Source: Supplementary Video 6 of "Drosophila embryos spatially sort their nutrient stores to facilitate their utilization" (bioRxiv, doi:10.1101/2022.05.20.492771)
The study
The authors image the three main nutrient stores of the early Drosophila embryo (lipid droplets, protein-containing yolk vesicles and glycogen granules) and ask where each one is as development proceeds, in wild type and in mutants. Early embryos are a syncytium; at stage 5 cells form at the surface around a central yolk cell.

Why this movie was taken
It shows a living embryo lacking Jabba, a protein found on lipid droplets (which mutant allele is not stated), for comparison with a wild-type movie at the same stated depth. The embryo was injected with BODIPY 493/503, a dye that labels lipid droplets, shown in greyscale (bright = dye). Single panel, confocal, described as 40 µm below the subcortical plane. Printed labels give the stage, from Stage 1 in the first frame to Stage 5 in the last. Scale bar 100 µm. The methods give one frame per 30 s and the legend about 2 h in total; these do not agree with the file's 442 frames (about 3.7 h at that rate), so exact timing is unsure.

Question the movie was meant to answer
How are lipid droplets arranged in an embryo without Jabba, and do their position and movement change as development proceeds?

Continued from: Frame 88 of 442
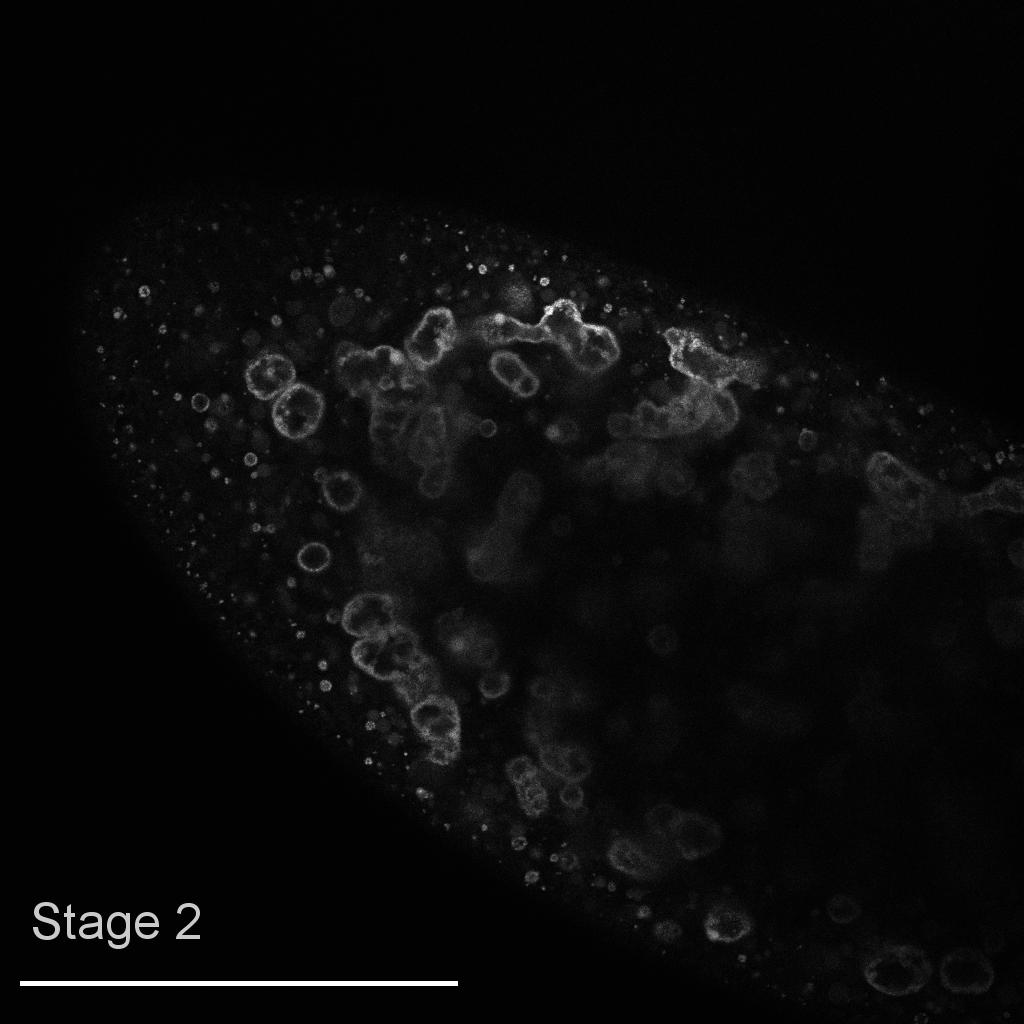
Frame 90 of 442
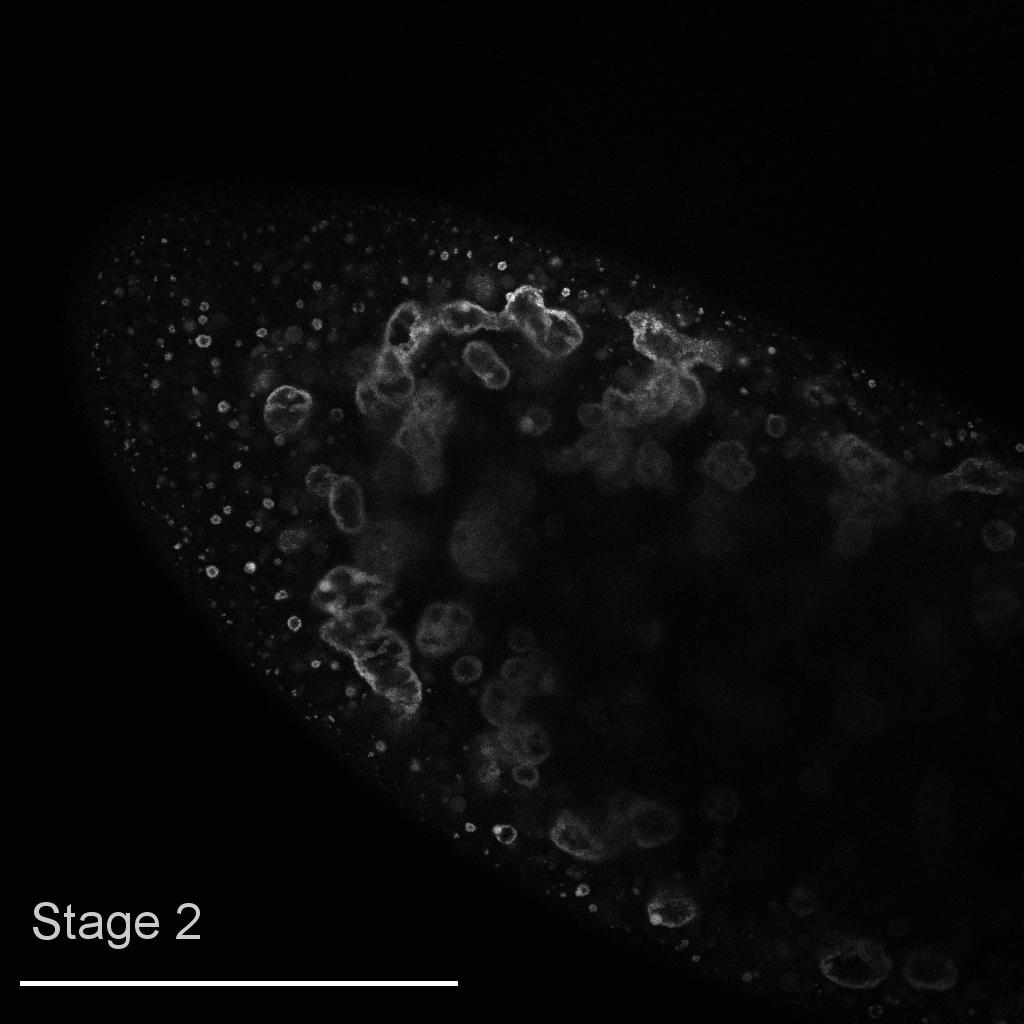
The ooplasmic pulse has strengthened: bodies on the two flanks move about 9–13 µm toward the pole, split fairly evenly over two steps, while deep bodies move only about 2–4 µm. The large ringed body near the pole shifts about 2 µm, so the streams slow as they converge there. Sustained, graded movement fits cortically driven flow dragging past stiffer yolk, with contraction probable but not shown.

Convergence also carries material vertically. One of the paired bodies near the pole disappears and a neighbouring ring becomes a grainy patch, while a blurred deeper body sharpens into an oval shell beside another ring that has shrunk. On one flank, an oval body now joins the necked mass and lower lobes in a continuous chain tens of micrometres long. The flow may have pressed coats together, but an existing bridge entering the section is likelier. Opposite, a grainy link resolves into lipid-lined compartments, again suggesting shared coats. Even this stronger flow visibly disperses no clump.

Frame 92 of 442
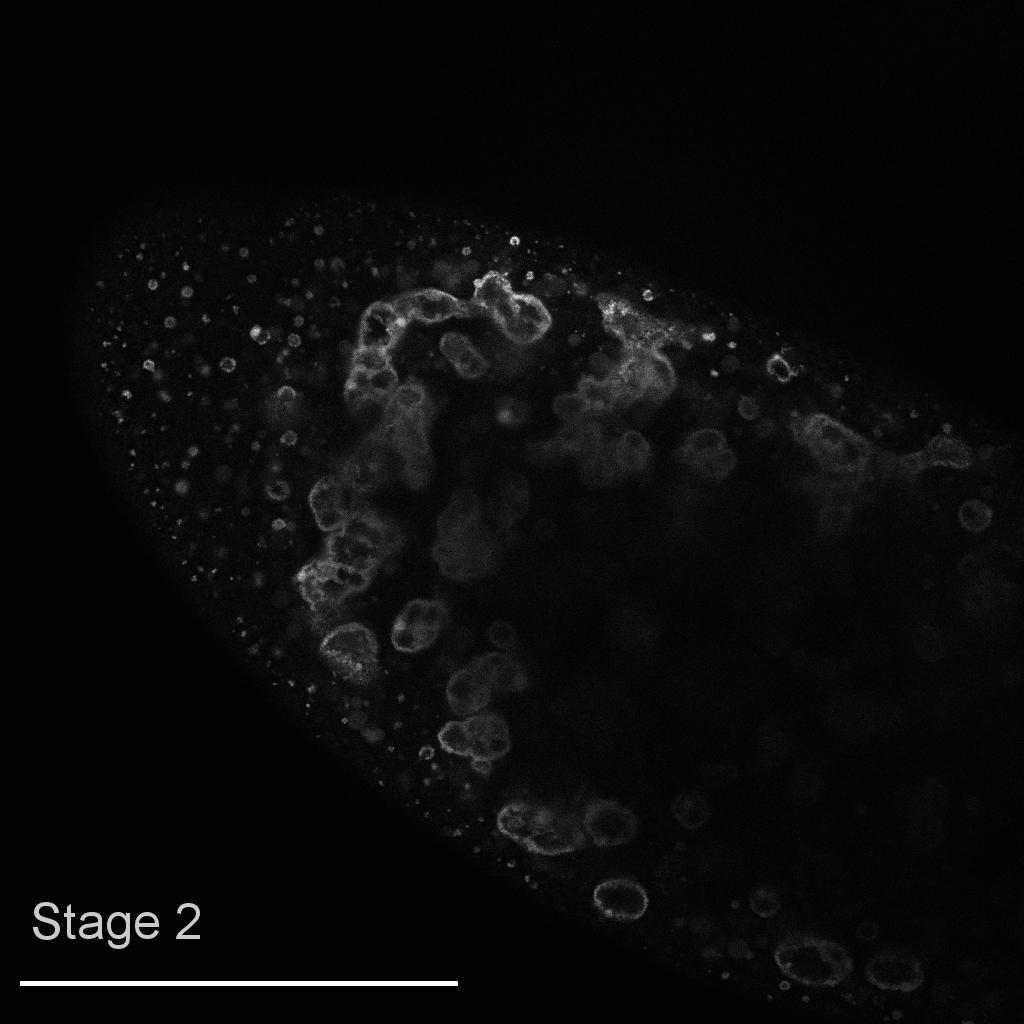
The poleward pulse continues with little loss of speed, so it now spans several frames. Flank bodies travel about 7–12 µm toward the pole in two similar steps, while deeper ones move about 4–6 µm, so the drag now reaches further into the yolk. Large bodies near the pole also shift poleward by some 3–5 µm while the egg outline stays put. Cytoplasm must therefore return elsewhere, perhaps out of this plane or among the small rings near the pole, which are hard to track individually.

Vertical movement fits that: the ringed body near the pole turns grainy and largely disappears, while deep haze between the oval body and the lobed mass becomes a compartmented coat. The mass's lower lobe now looks detached, but its grainy edge suggests a grazing section rather than breakage. Elsewhere the long arched chain keeps its necks and cores as it moves, showing how firmly these droplet-coated bodies are held together without Jabba.

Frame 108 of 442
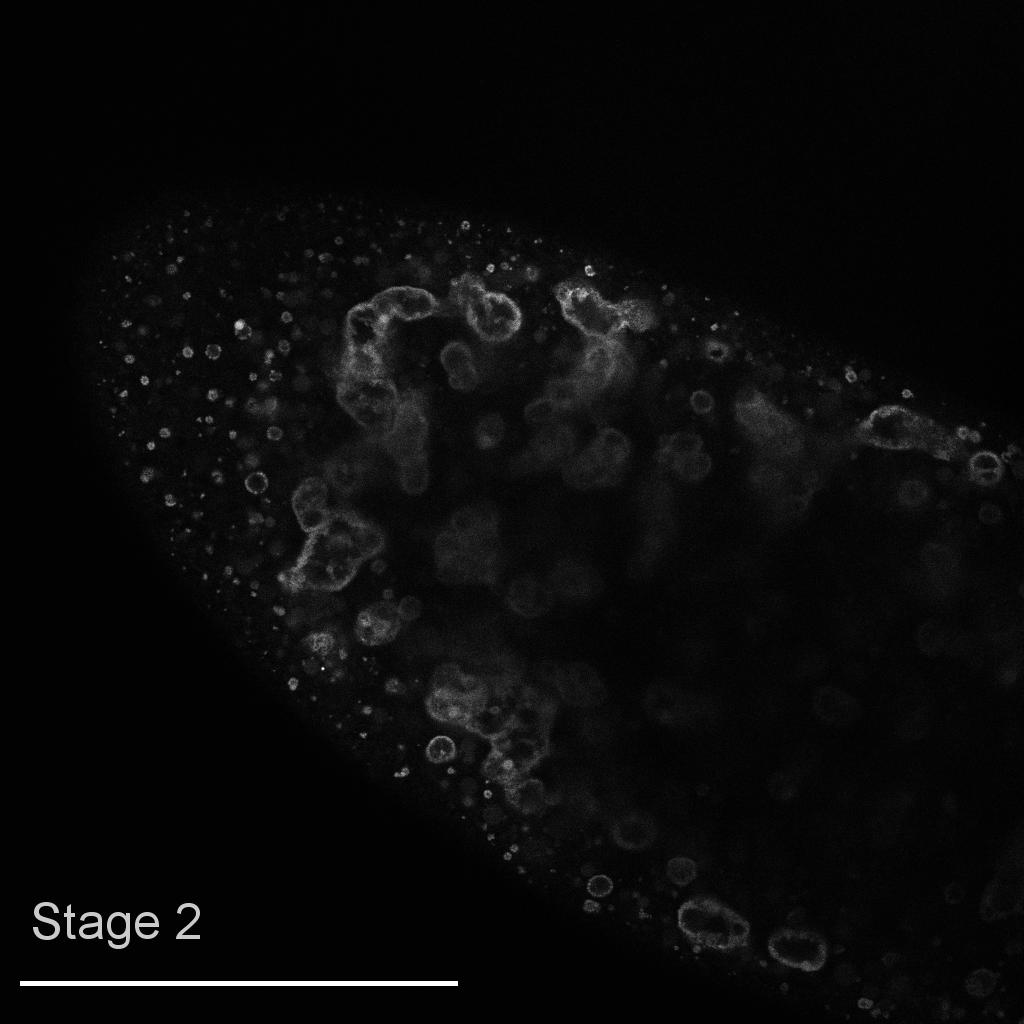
The ooplasm completes another pause-and-pulse cycle. After the previous burst fades by about frame 95, flank bodies hold nearly still, drifting back perhaps 1-2 µm, until about frame 103. The next burst carries two oval bodies on one flank roughly 18 µm toward the pole between frames 105 and 108, bodies on the other about 8-10 µm, and those in the near-pole arch only 2-5 µm. The spacing again matches the earlier bursts, strengthening the case for cell-cycle-timed cortical flow, which in wild type helps spread nuclei along the axis.

During the pause, a two-cored body fades and returns, and two lobes alternate between separate and shared outlines, so this is vertical movement, not fusion. The burst then crowds several flank bodies into a compartmented mass about 30 µm across. Convergent flow may be pressing droplet coats together, making clumping more plausible than before, but lasting attachment is unproven. No droplets visibly disperse.

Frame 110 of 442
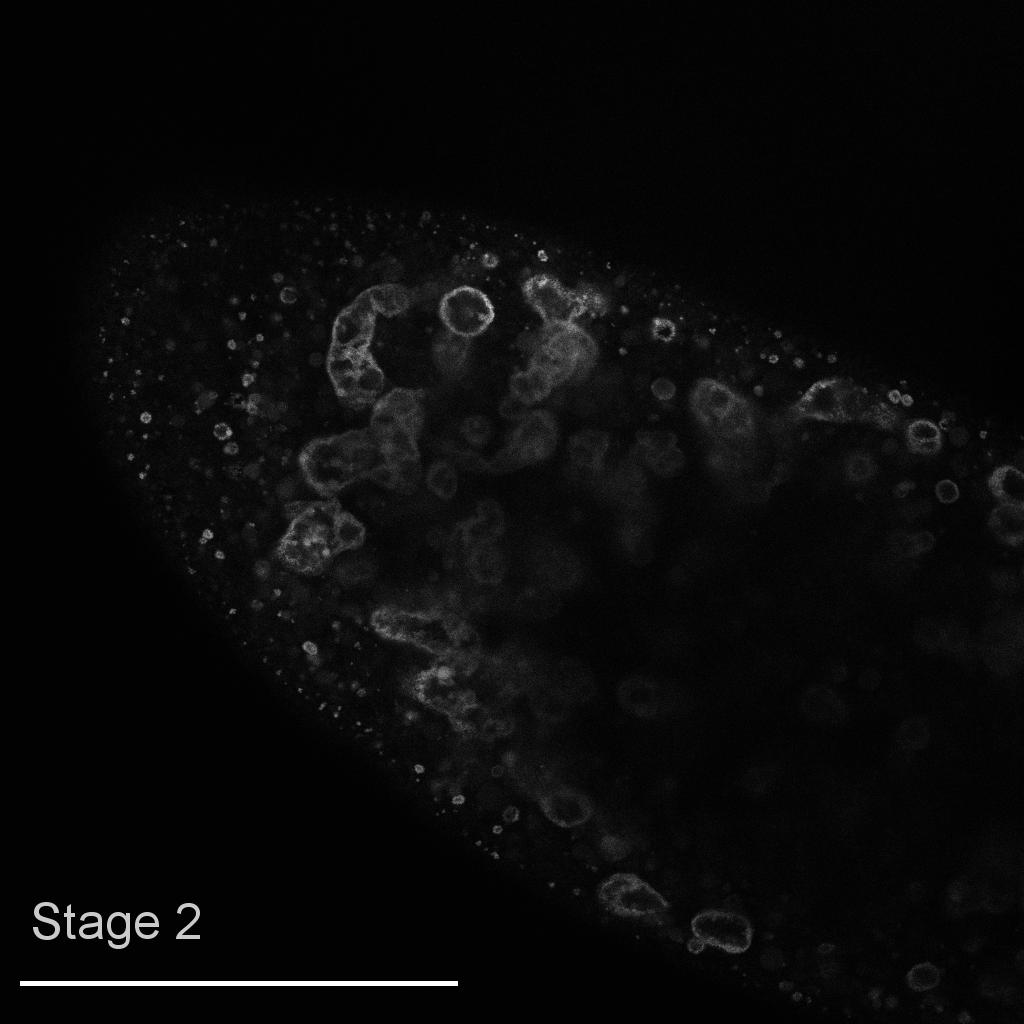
The poleward pulse is still at full strength. Two oval bodies on one flank travel about 18–20 µm in two nearly equal steps, and bodies along the other flank move about 13–16 µm. The large ringed body nearer the pole moves about 6 µm, the arch beside it only 3–4 µm, and deep bodies roughly 3–6 µm. This slowing where the streams meet fits bulk flow, probably driven by the cortex, that must turn out of the section.

Material does change level there. Between the arch and the lobed mass, haze sharpens into a branched, compartmented coat, while a two-cored body fades and the lobed mass turns grainy as a side chamber stays attached. The flank mass I suggested might have been pressed together thins to a grainy patch as another elongated coat comes into view beside it. Its crowding was therefore weak evidence for clumping. BODIPY stays on the coats, and no droplets visibly disperse.

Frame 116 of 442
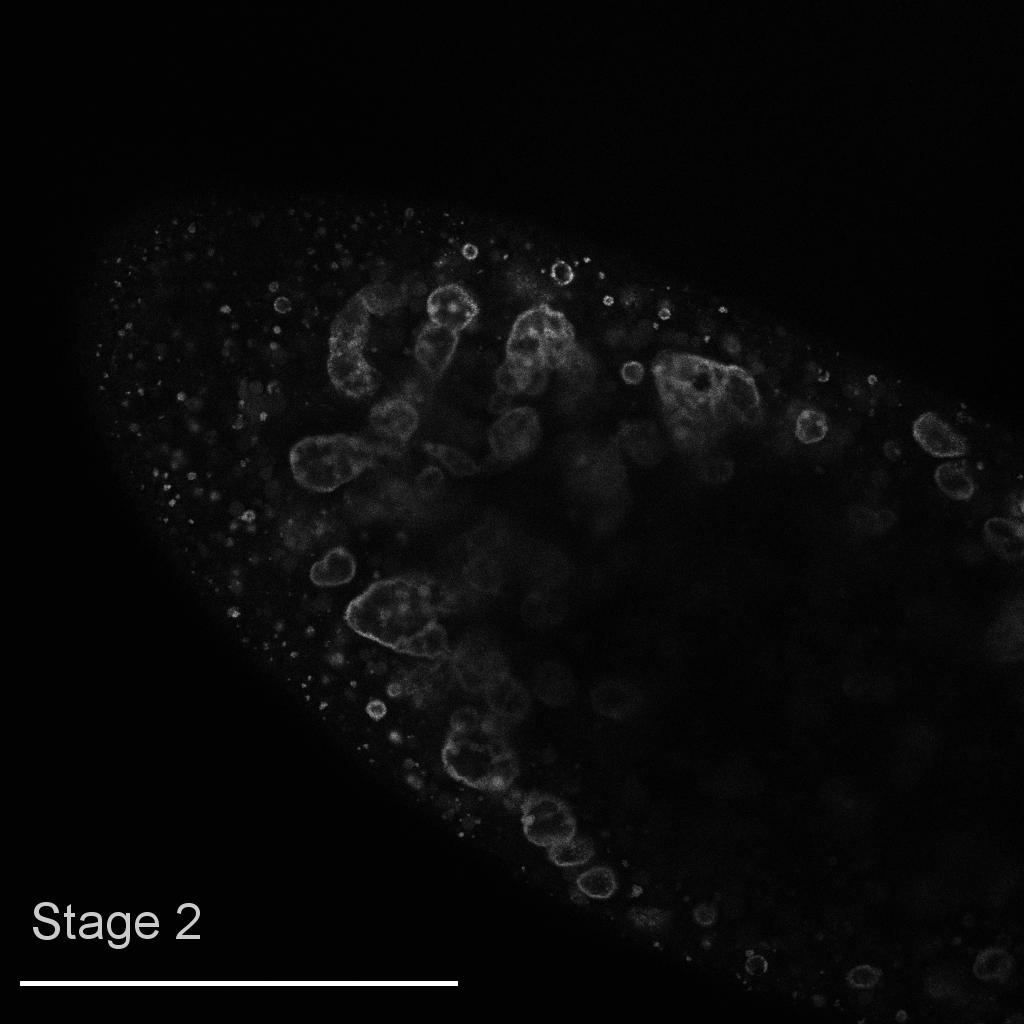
The ooplasmic pulse is running down. Flank bodies move about 7 µm toward the pole in the first step, then roughly 5 and 3 µm, and nearly stop from about frame 113. The arch near the pole barely moves, and the ringed body shifts only 3–4 µm. This gradual braking fits a flow losing its drive, probably as cortical contraction relaxes. It ends some 18 frames after the previous burst faded, keeping the rhythm.

On one flank, an elongated grainy body closes on the oval body ahead as they slow, and they come to share one compartmented outline about 24 µm across. That outline persists after the flow stops, making it a better candidate for flow-driven clumping than the earlier flank mass, though haze already lay between them and its longer-term stability is untested.

Elsewhere, a grazed coat opens into a shell with several inner compartments, and the ringed body gains an attached chamber, both probably through vertical movement. No droplets visibly disperse.

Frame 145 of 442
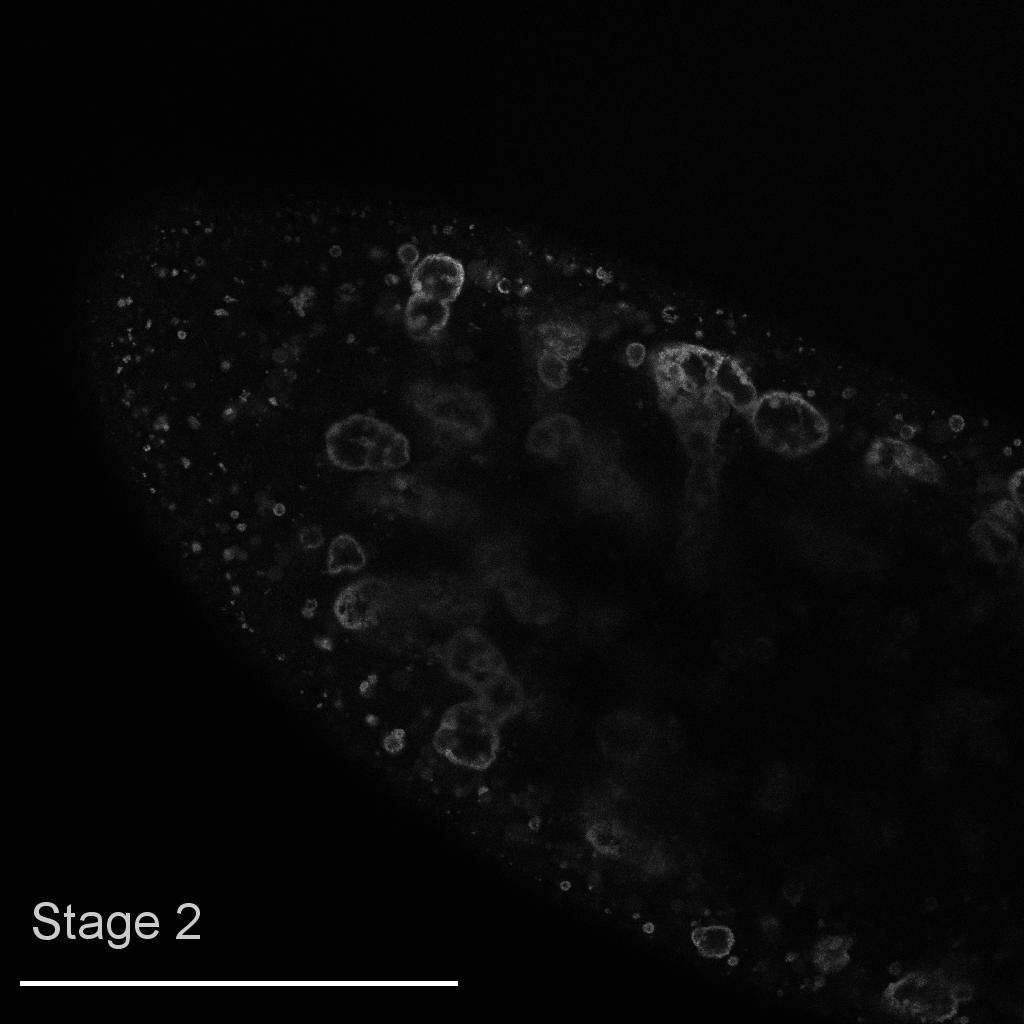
The ooplasm runs through another full cycle and begins a further poleward pulse. Flank bodies drift back about 2–3 µm until around frame 121, move poleward by frame 131, then slip back some 3–6 µm by frame 140. By frame 145, bodies on one flank have advanced about 10–16 µm, while the near-pole bodies move much less. This timing fits the earlier rhythm. The recoil suggests that stretched cortex or yolk relaxes between contractions, so each pulse is partly undone.

The compartmented mass I favoured as a flow-driven clump survives the first pause. By frame 126, however, only a smooth body about 14 µm across lies there, and a larger mass then occupies the site. Its identity is uncertain, which weakens that case. The newer mass touches a neighbouring ring, separates during the pause and touches again, so contact need not mean lasting attachment. It also trails a chambered chain far into the yolk.

Near the pole, the arch fades and the large ringed body shrinks to a grainy patch, probably by leaving the section. Dispersal remains unseen.

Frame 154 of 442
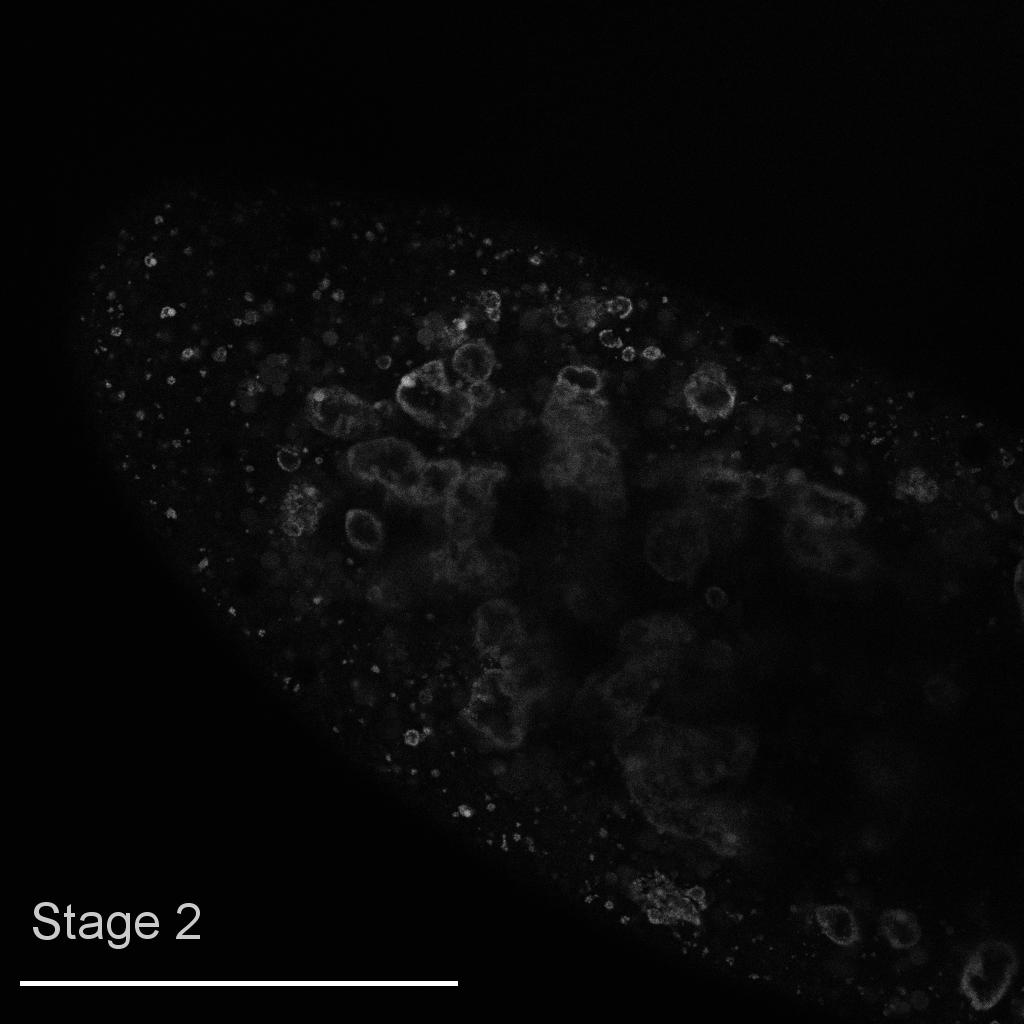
The ooplasmic flow reverses direction, much more strongly than before, as nuclei probably begin to reach the surface. Bodies on one flank first advance another few micrometres toward the pole, farther from it about 8–13 µm, and stall around frames 148–149. They then move back, by 23–33 µm for the fastest and still moving at the end. The other flank moves less and in mixed directions. My last note treated backward slips as passive recoil, but this larger movement suggests a driven return flow. Large shells nearer the interior shift little or slightly toward the pole, so the layers partly counterflow. In wild type, cortical contraction during early nuclear cycles draws surface material toward mid-embryo and sends interior cytoplasm toward the poles [PMC10645513]; a similar circulation is likely here.

From about frame 149, round unstained discs about 6–7 µm across appear in the outer cytoplasm, several within a few micrometres of the surface. They lack a lipid rim, and their size and place fit nuclei arriving at the cortex, although no nuclear label confirms it.

Turnover through the section is heavy. A multi-cored body about 33 µm long sharpens and then fades, the chambered flank mass shrinks to one ring, and a speckled coat appears on the opposite flank. None visibly breaks up, so even reversed flow does not disperse the clumps.

